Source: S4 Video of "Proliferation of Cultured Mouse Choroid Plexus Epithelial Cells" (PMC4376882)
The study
The authors culture choroid plexus epithelial cells from mouse pups (postnatal day 4 to 10) and use cell-cycle reporters, EdU labelling and live imaging to test how the cells respond to a scratch injury and to the growth factors IGF-1 and EGF.

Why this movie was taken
It is the comparison condition for a scratched culture given IGF-1 plus EGF. The caption says no growth factors, but the related figure legend says EGF alone, so the exact treatment is unsure. Cells are a confluent monolayer from Fucci mice, pre-treated with Ara-C to remove dividing non-epithelial cells (about 90-95% pure), then scratched with a microspatula. Red nuclei: mKO2, G0/G1. Green nuclei: mAG1, S, G2 and M. Both together (orange): S phase. Grey: bright field overlay. Single panel, 10X objective, frames every 15 or 20 min; printed clock 0 to 21 h 30 min. Scale bar 100 µm.

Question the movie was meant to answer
In this condition, what happens to the scratched area and to the cells' cell-cycle reporter colours over about 22 h, and where?

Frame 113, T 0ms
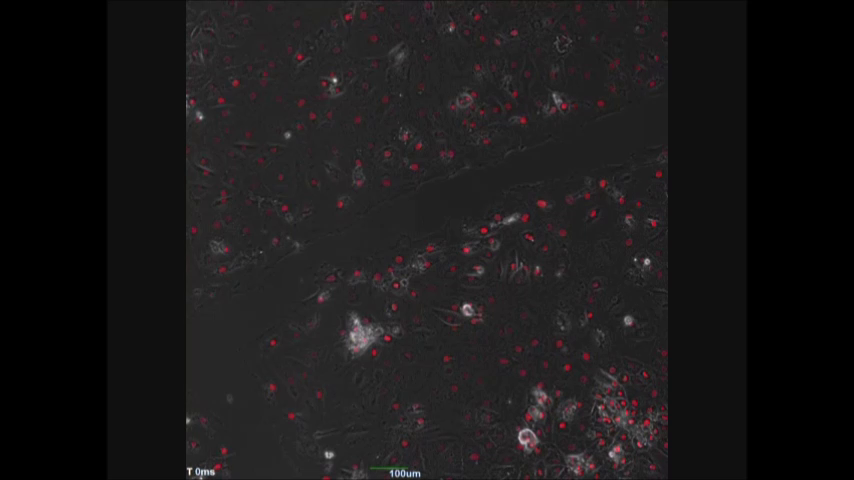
Choroid plexus epithelial cells form a single polarized sheet, joined by tight junctions, that secretes cerebrospinal fluid and separates it from the blood. In the animal this epithelium renews very slowly, so most of its cells rest in G0/G1. Here a cultured sheet has been torn with a microspatula, which removes neighbours and frees the edge cells to spread. The movie's own title says no growth factor was added, so it asks whether injury alone is enough to close the gap, and whether any cells re-enter the cycle. Fucci reads this through protein destruction: the mKO2-Cdt1 fragment persists in G0/G1 and is degraded in S phase, while the mAG1-geminin fragment builds up from S phase and is destroyed as mitosis ends.

At time zero the sheet is freshly wounded and apparently quiescent. Every clearly labelled nucleus carries mKO2, both beside the wound and far from it, and I see no convincing mAG1. The varied mKO2 brightness may reflect depth or time in G0/G1; in mouse immune cells the Cdt1 reporter is brighter in quiescent G0 than in cycling G1 (PMC3774768). A cell-free strip, roughly 100-150 µm across, runs between two margins and opens at one end into bare ground up to about 300 µm wide. A small island of mKO2 cells sits on the far side of that broad end, so its cells also face free space. Crumpled, refractile material along one margin is probably damaged or peeled-back cells. Clumps elsewhere suggest the monolayer is uneven.

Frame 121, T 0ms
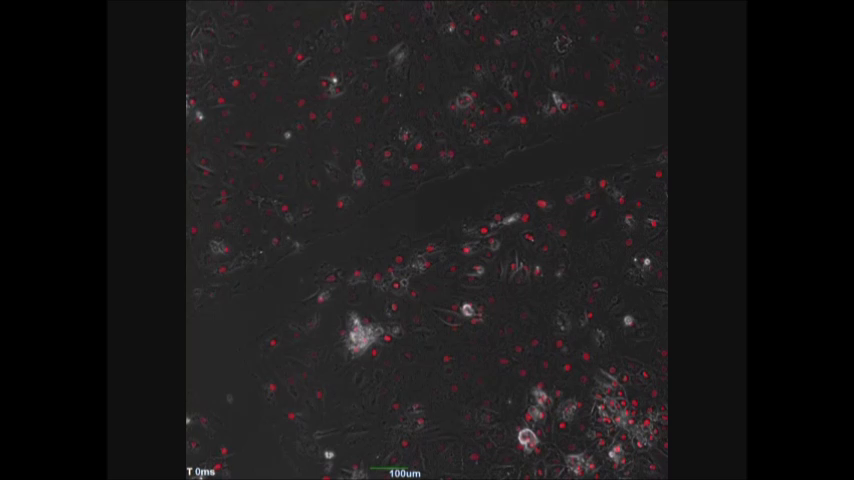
The epithelium has not changed, and the printed clock still reads zero, so no biological time has passed. The matching nuclei and wound margins mark the starting state and cannot tell us whether the cells are slow to respond.

The two wound edges do start out differently. On one side, the sheet ends in a thin, fairly continuous border, with its nearest labelled nuclei mostly set back from the gap, so flat cytoplasm probably already reaches the edge. On the other side, the margin is ragged, and several of the brighter mKO2 nuclei sit among refractile, bunched material. Those cells are probably retracted or partly peeled by the microspatula, which could concentrate their nuclear signal, so their brightness need not mean a different cell-cycle state. Both margins still carry mKO2 without convincing mAG1, consistent with G0/G1.

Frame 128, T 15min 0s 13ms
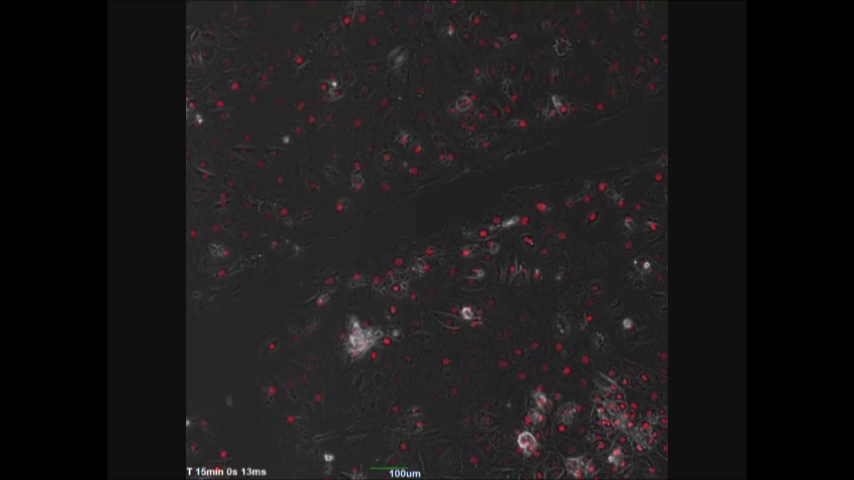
The epithelium has not measurably begun to close the wound in its first 15 minutes on the clock. Nuclei on both margins, and far from them, moved by the same small amount in the same direction. That is drift of the whole field, not migration, and the gap between the margins kept its width. The bunched cells along the ragged margin also kept their arrangement, so they have neither flattened back down nor detached.

In other wounded epithelia, calcium and ERK signals can spread from the edge within minutes, and thin lamellipodia follow before cell bodies move. Such signalling may be under way here, but neither reporter would show it, and thin protrusions would be hard to see at this magnification.

The labelled nuclei still carry mKO2 without convincing mAG1. This is expected even if some cells are responding, because cells leaving G0 typically need many hours to reach S phase. Quiescence at this point therefore says little about the treatment.

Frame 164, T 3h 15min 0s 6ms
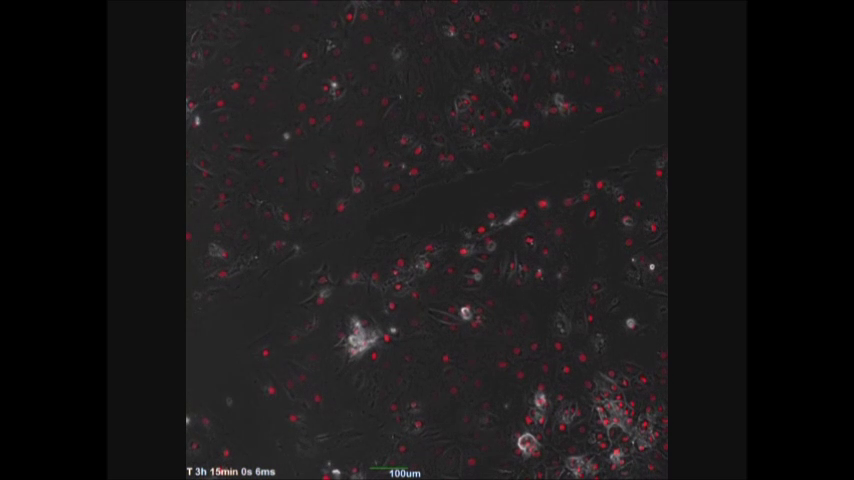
The wounded epithelium has begun to spread, mostly by extending flat cytoplasm while its nuclei lag behind. A thin, curved border now reaches into the broad end of the gap from the ragged side, and faint cell texture lies ahead of the labelled nuclei at the narrow end, leaving a shorter, tighter cell-free strip. Several nuclei on that margin have shifted roughly 10-20 µm toward the gap, while most deeper nuclei held nearly still, so drift alone does not explain this. The opposite margin moved less.

Free-edge cells are probably pushing out actin-driven lamellipodia and gripping new substrate, pulling their bodies along later. The bunched material largely persists, so the advance seems to come from flat cells around it rather than from its unfolding.

Labelled nuclei still carry mKO2 without convincing mAG1 at the edge or deeper in the sheet. This early advance therefore precedes any detectable S-phase entry and needs no new cells, though G0-to-G1 progression would be invisible to Fucci.

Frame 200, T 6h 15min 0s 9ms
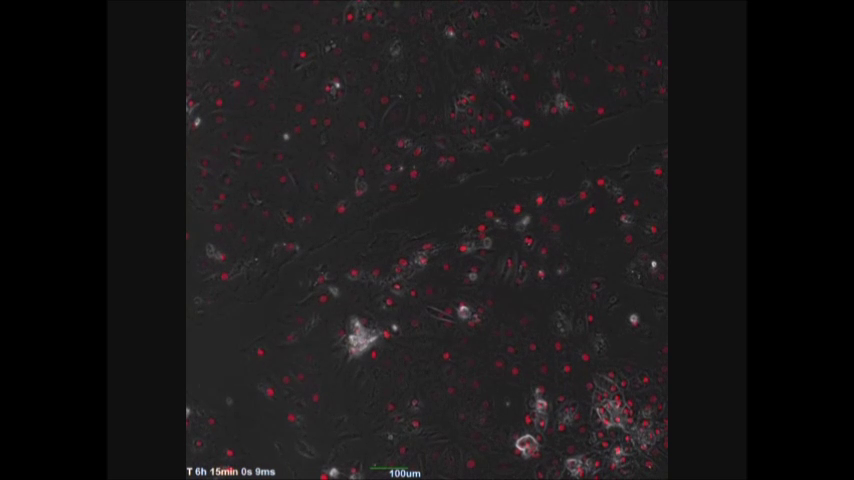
The epithelium keeps closing the gap by spreading, and cytoplasm still leads the nuclei. From the ragged margin, a thin front now lies roughly 50-60 µm ahead of the nearest bright nuclei, which moved only about 5-15 µm. The border at the broad end has also pushed farther in. The opposite border moved little, so closure is lopsided, and the open strip has narrowed to about half its earlier width in places. At the narrow end, faint cell edges now occupy more of the gap.

The advance is probably driven by lamellipodia on newly exposed substrate, with nuclei held back by cell bodies and neighbours. One refractile strand on the ragged margin shortened, bent and separated from a nearby nucleus, which ended closer to the gap. This suggests released tension or retracting debris, though other clumps persist.

Labelled nuclei at the edge and deeper in the sheet still carry mKO2, without convincing mAG1. Six hours of closure has therefore occurred without detectable S-phase entry, though it is still early for resting cells to reach S phase.

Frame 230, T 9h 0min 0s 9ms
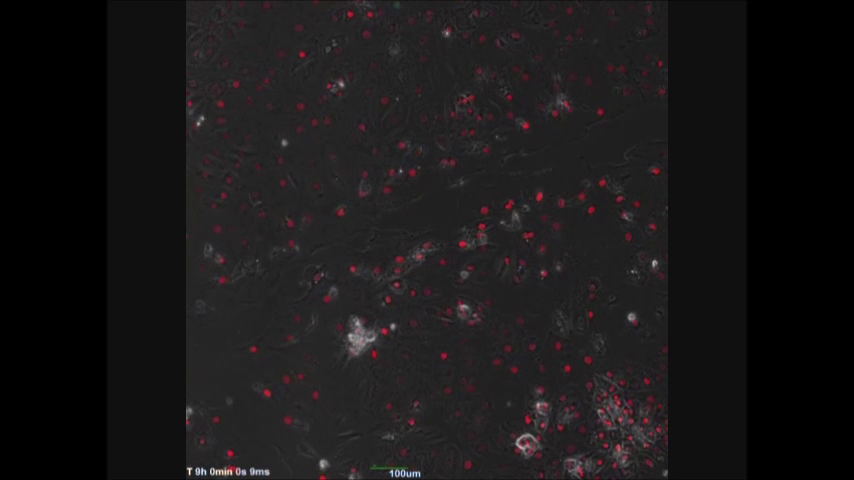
The epithelium is still closing the gap at an even pace, with cell bodies now moving forward behind the spread cytoplasm. Along the narrower stretch the front from the ragged side kept advancing at about 5 µm per hour, as it had since 3 h, while the opposite front hardly moved, so the open strip there fell from about 80 to 60 µm. Several nuclei along the ragged margin advanced roughly 5-20 µm, while many deeper nuclei barely moved. A few nuclei on the opposite side also edged inward. The steady pace argues for sustained crawling, probably by lamellipodia, rather than a single burst of spreading, with junctions to the cells behind holding the bodies back.

At the ragged margin, refractile cells changed shape, and one bright mKO2 nucleus became irregular and double-looking. Overlap or damage fits better than division, because no mAG1 preceded it.

Nuclei at the edge keep mKO2 without convincing mAG1. One faint possible mAG1 signal has emerged since about 7 h far from the wound, at the limit of the field on the smooth-margin side, and it has persisted to 9 h. It could be an isolated S/G2 cell, perhaps a residual non-epithelial one, and gives no sign of wound-driven cycling.

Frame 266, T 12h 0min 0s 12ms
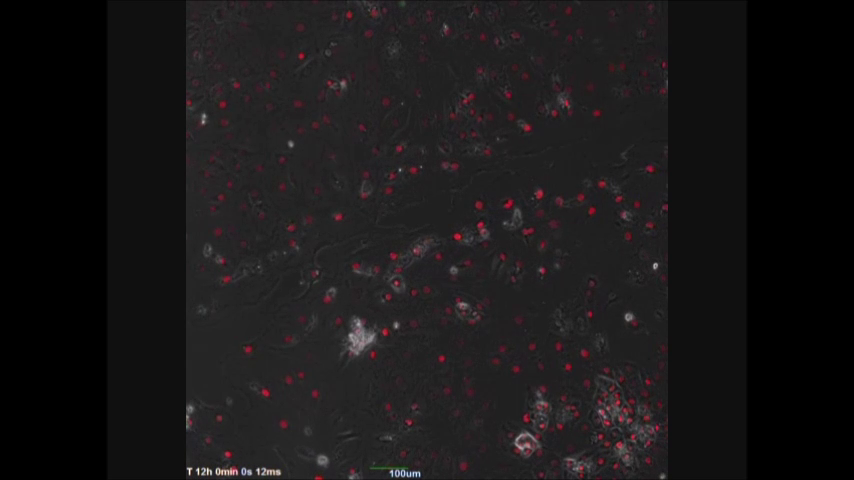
A cell far from the wound is probably now in S or G2. The weak mAG1 signal at the limit of the field, roughly 450 µm behind the smooth margin, stayed in one nucleus-sized spot and brightened by about 40% between 9 and 10 h, then held, as expected when geminin accumulates. Its distance from the injury makes a wound cue unlikely, and it may not be epithelial.

One cell among the refractile cells at the ragged margin is a weaker candidate. Its nucleus carried mKO2 at 9 h, then dimmed and gave a faint mixed mKO2-mAG1 signal that was granular and barely visible by 12 h. S phase would degrade Cdt1 while geminin builds up, but autofluorescence from a damaged cell could look similar, and mAG1 alone has not followed. Other clearly labelled nuclei keep mKO2.

Closure continues without depending on them. Along the narrower stretch the two fronts are now only about 25-50 µm apart, mainly because the ragged side kept advancing, while the broad end stays open. A few ragged-margin nuclei moved roughly 15-25 µm, toward and partly along the gap, and others barely moved. Edge cells are probably crawling at different speeds, held back by their neighbours.

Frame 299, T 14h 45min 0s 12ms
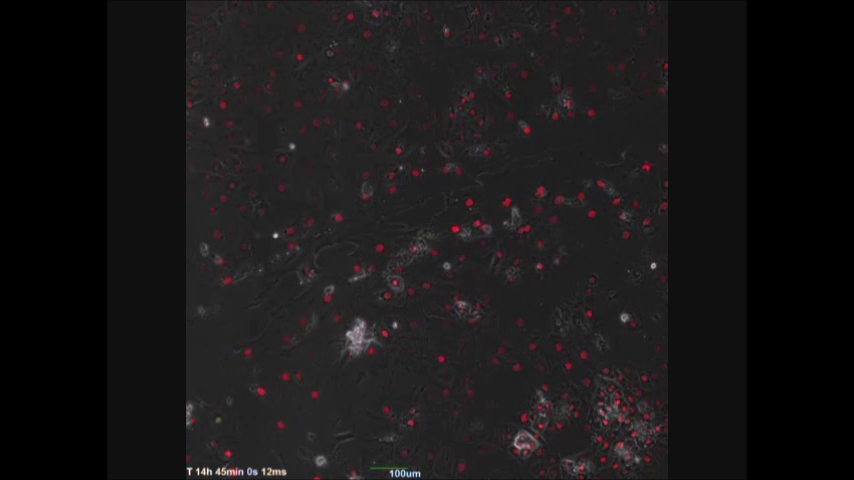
The first G1-to-S switch followed from start to finish of the colour change comes from a cell at the edge of the small island across the wound's broad end, facing bare substrate. Its nucleus held mKO2 at 12 h, gained mAG1 from about 13 h, and was evenly mixed by 14 h 15 min to 14 h 45 min as mKO2 fell. That sequence fits Cdt1 being destroyed as geminin accumulates. Free space or low crowding may favour its cycling, though one cell cannot show that, and Ara-C pre-treatment does not exclude a residual non-epithelial cell.

The mAG1 cell at the field limit, far from the wound, brightened to a peak near 13 h, dimmed slightly, then lost its signal between 13 h 15 min and 13 h 30 min. Abrupt geminin destruction at the end of mitosis would look like this, but I see no rounded cell or daughters, so detachment or leaving the field remains possible. The refractile edge candidate looks weaker: its faint signal is diffuse and granular rather than nuclear, so autofluorescence from damaged cells is more likely than S phase.

Edge cells keep migrating while carrying mKO2. One nucleus beside the refractile cells moved steadily about 40 µm into and along the gap, others moved 20-25 µm, and a close neighbour barely shifted. The fronts along the narrower stretch are now about 20-30 µm apart, while the curved border at the broad end became more hooked, probably a lamella turning or partly retracting.

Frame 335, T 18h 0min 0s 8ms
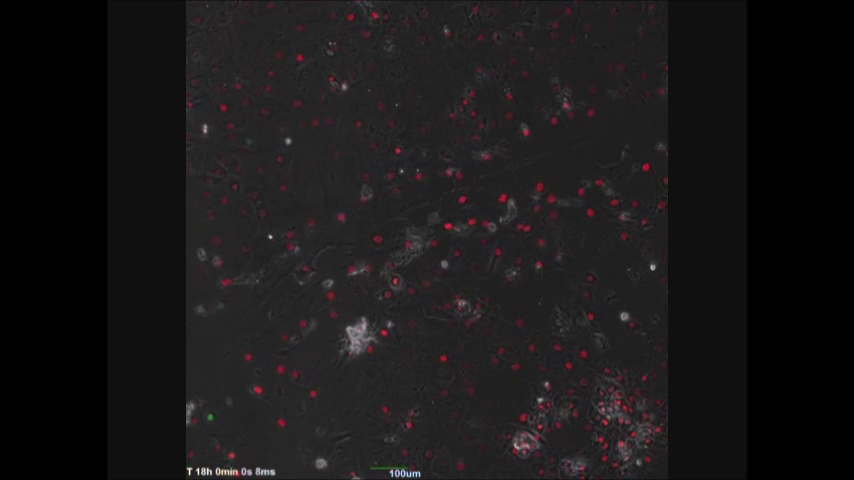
The cycling cell at the edge of the island across the broad end has moved fully into the mAG1 state, so it is in S or G2 and the S-phase call holds. Its nucleus lost the remaining mKO2 over the first hour or two, then brightened in mAG1 and stayed single, as expected when Cdt1 is destroyed and geminin keeps accumulating. It has not divided. A weak mAG1-like nucleus-sized spot on the smooth-margin side, roughly 280 µm from the wound, appeared from about 17 h 15 min and needs to persist before it counts. Inside the broad end, just ahead of the smooth margin, a small pale body beside a rounded cell appeared from about 16 h 30 min and has only a trace of mAG1, so it cannot yet be called.

Wound-edge cells keep migrating with mKO2 in their nuclei. Several on the ragged side moved roughly 15-25 µm into or along the gap while deeper nuclei stayed nearly still. Along much of the narrower stretch the two fronts now touch or lie within about 10-20 µm, so the sheets have probably begun to meet there, while the broad end stays cell-poor. The granular edge material that had looked like an S-phase candidate briefly became sharply refractile, then spread out without a mAG1 nucleus forming, which favours a damaged cell rounding or fragmenting. Closure still depends on migration, with no convincing mAG1 along the advancing ragged margin.

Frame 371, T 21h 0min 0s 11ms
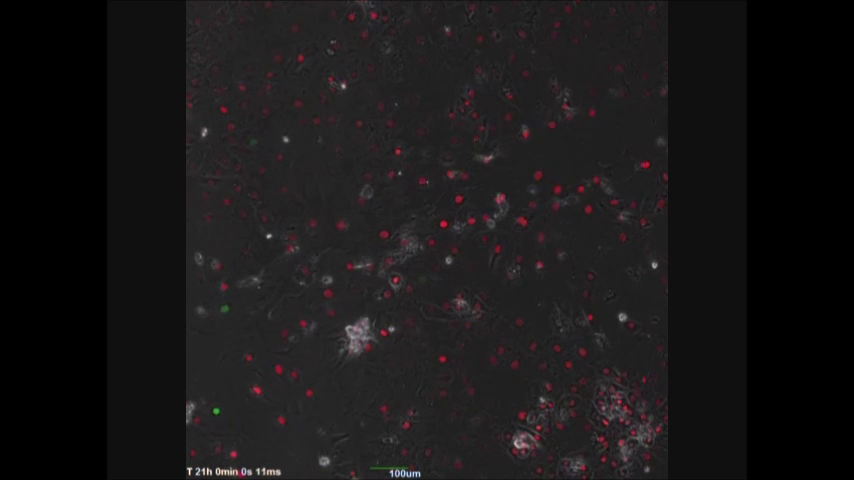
A second cell beside free space has entered S phase or G2, this one within the wound's broad end just ahead of the smooth margin. Its nucleus brightened sharply in mAG1 between 18 h and 18 h 30 min, then again toward 21 h as geminin built up. No clear mKO2 nucleus was there at 18 h, so its G1-to-S switch was not captured. It lies next to a rounded cell, and neither its margin of origin nor its epithelial identity is certain. Both strong mAG1 cells therefore border the broad, cell-poor end rather than the crowded sheet, though cycling remains rare. The first has moved about 20 µm but stays single and undivided. The weak signal deeper on the smooth-margin side has persisted at nuclear size and levelled off from about 19 h, so it is probably a third mAG1 cell, about 280 µm from the wound.

Several ragged-edge nuclei advanced 10-30 µm while keeping mKO2, and a refractile cell contracted against one of them. The hooked border has faded, and the paired fronts along the narrower stretch have also become faint, perhaps as lamellae merged or flattened where the margins met. Cell-poor areas remain at the broad end, so full closure is not evident. Migration without division still explains nearly all the narrowing.

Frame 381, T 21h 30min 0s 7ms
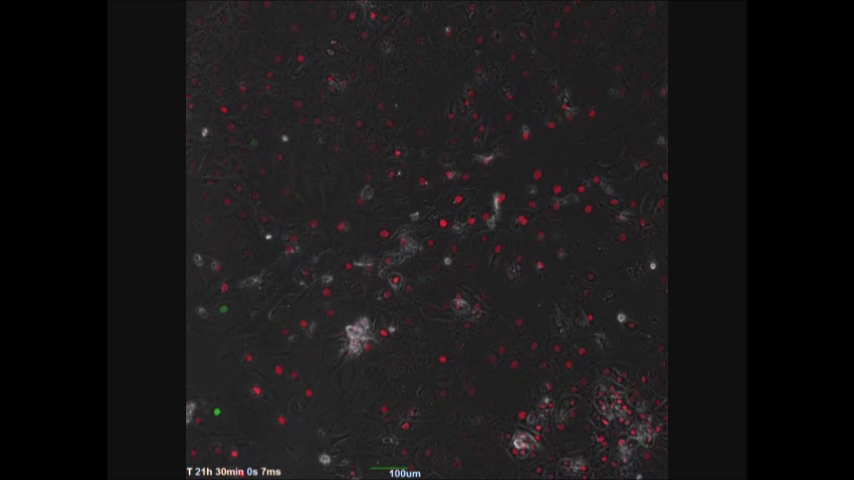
The epithelium ends the recording with its wound much narrowed, its margins probably in contact along part of the narrower stretch but still cell-poor at the broad end, and nearly all labelled nuclei still carry mKO2. Most moved only a few micrometres in this last half hour, so little further closure is detectable. Both strong mAG1 cells at the broad end persist, single and undivided, so neither has yet added a cell to the repair. The weaker signal deeper on the smooth-margin side also persists without brightening, and an even fainter one behind the ragged margin at the last time point cannot be confirmed.

The ragged margin is still remodelling. A refractile cell beside an mKO2 nucleus drew out into a bright, narrow strand, probably contracting or detaching. Farther along, a bright, double-looking nucleus dimmed by about half between 21 h 15 min and 21 h 30 min, with no mAG1 replacing its mKO2. That argues against S-phase entry; protein leakage from a dying cell, flattening of a bunched cell or a small local focus shift fits better.

Overall, repair here relied on spreading and migration, with only rare cycling.

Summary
Choroid plexus epithelial cells form a joined, normally slow-renewing sheet. Here they repaired a scratch mainly by spreading and crawling, with very little cell-cycle entry. At 0 h a cell-free strip roughly 100-150 µm wide, opening to about 300 µm at one end, separated a thin, continuous margin from a ragged one, and clearly labelled nuclei carried mKO2 (G0/G1). Nothing measurable changed by 15 min. From about 3 h flat cytoplasm advanced ahead of the nuclei, almost all from the ragged side and at a steady rate near 5 µm per hour, probably as actin-driven lamellipodia. Edge nuclei followed unevenly, some moving while close neighbours stayed nearly still, and kept mKO2. By about 16 to 18 h the two fronts touched or nearly touched along much of the narrower stretch, while the broad end stayed cell-poor. A cell far from the wound showed mAG1 from about 7 h and lost it abruptly by 13 h 30 min. One cell on an island bordering the broad end passed from mKO2 through a mixed state to mAG1 between 12 and 18 h, as expected when Cdt1 is degraded and geminin accumulates. A second mAG1 nucleus brightened within the broad end at 18 h 30 min. Neither of these two divided by 21 h 30 min.

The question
The movie answers partly. Cells from the wound margins, mostly the ragged one, spread into the scratch: in the narrower stretch the fronts were about 100 µm apart at 0 h, roughly 50-80 µm at 6 h, 25-50 µm at 12 h and nearly touching by 18 h. Full closure is uncertain because thin borders fade and the broad end stays sparse. Nearly all labelled nuclei remained mKO2-positive. Two strong mAG1 cells appeared, both beside free space at the broad end. Two weaker ones lay far from the wound on the smooth-margin side: the field-limit cell (about 7 to 13 h) and a faint persistent one (from about 17 h 15 min). The movie's title says no growth factor, agreeing with the caption, though the figure legend still conflicts. The paper's companion culture titled "with growth factor" began with about 2 mAG1 or mixed nuclei and ended with about 11 at the same clock time, against none and 3 here by the same count. That fits growth factor promoting cycling, but with one field each, and different wounds and starting states, it cannot separate EGF from IGF-1 or prove the effect.

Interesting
1. The two margins behaved differently: the ragged front advanced about 65-80 µm over some 15 h in the narrower stretch, while the smooth front moved only about 15-30 µm. Its cells may have lost more junctions or kept better matrix. The asymmetry is clear, its cause speculative. Laser or stencil wounds with clean edges, plus ZO-1 and matrix staining, would test this.

2. Both strong mAG1 cells bordered the broad, cell-poor end of the gap, while dense clusters and the advancing ragged margin showed none convincingly. Low crowding or free space may permit cycling, or these may be residual non-epithelial cells; the two weaker mAG1 cells far from the wound show that a free edge is not required. So few cells give low confidence. Varied plating density with EdU, YAP and transthyretin staining would help, as would filming past 22 h to look for division or G2 arrest. The abrupt mAG1 loss at the field limit could be a mitotic exit just missed.

3. Several edge nuclei stayed bright in mKO2 even after moving into the gap. Bunching alone therefore seems less likely. Long G0 residence could contribute, since in mouse immune cells quiescent G0 cells hold more Cdt1 reporter than cycling G1 cells (PMC3774768), or altered reporter turnover. Confidence is low to moderate, since depth affects brightness. Confocal measurement with Ki67 and p27 staining could separate these.

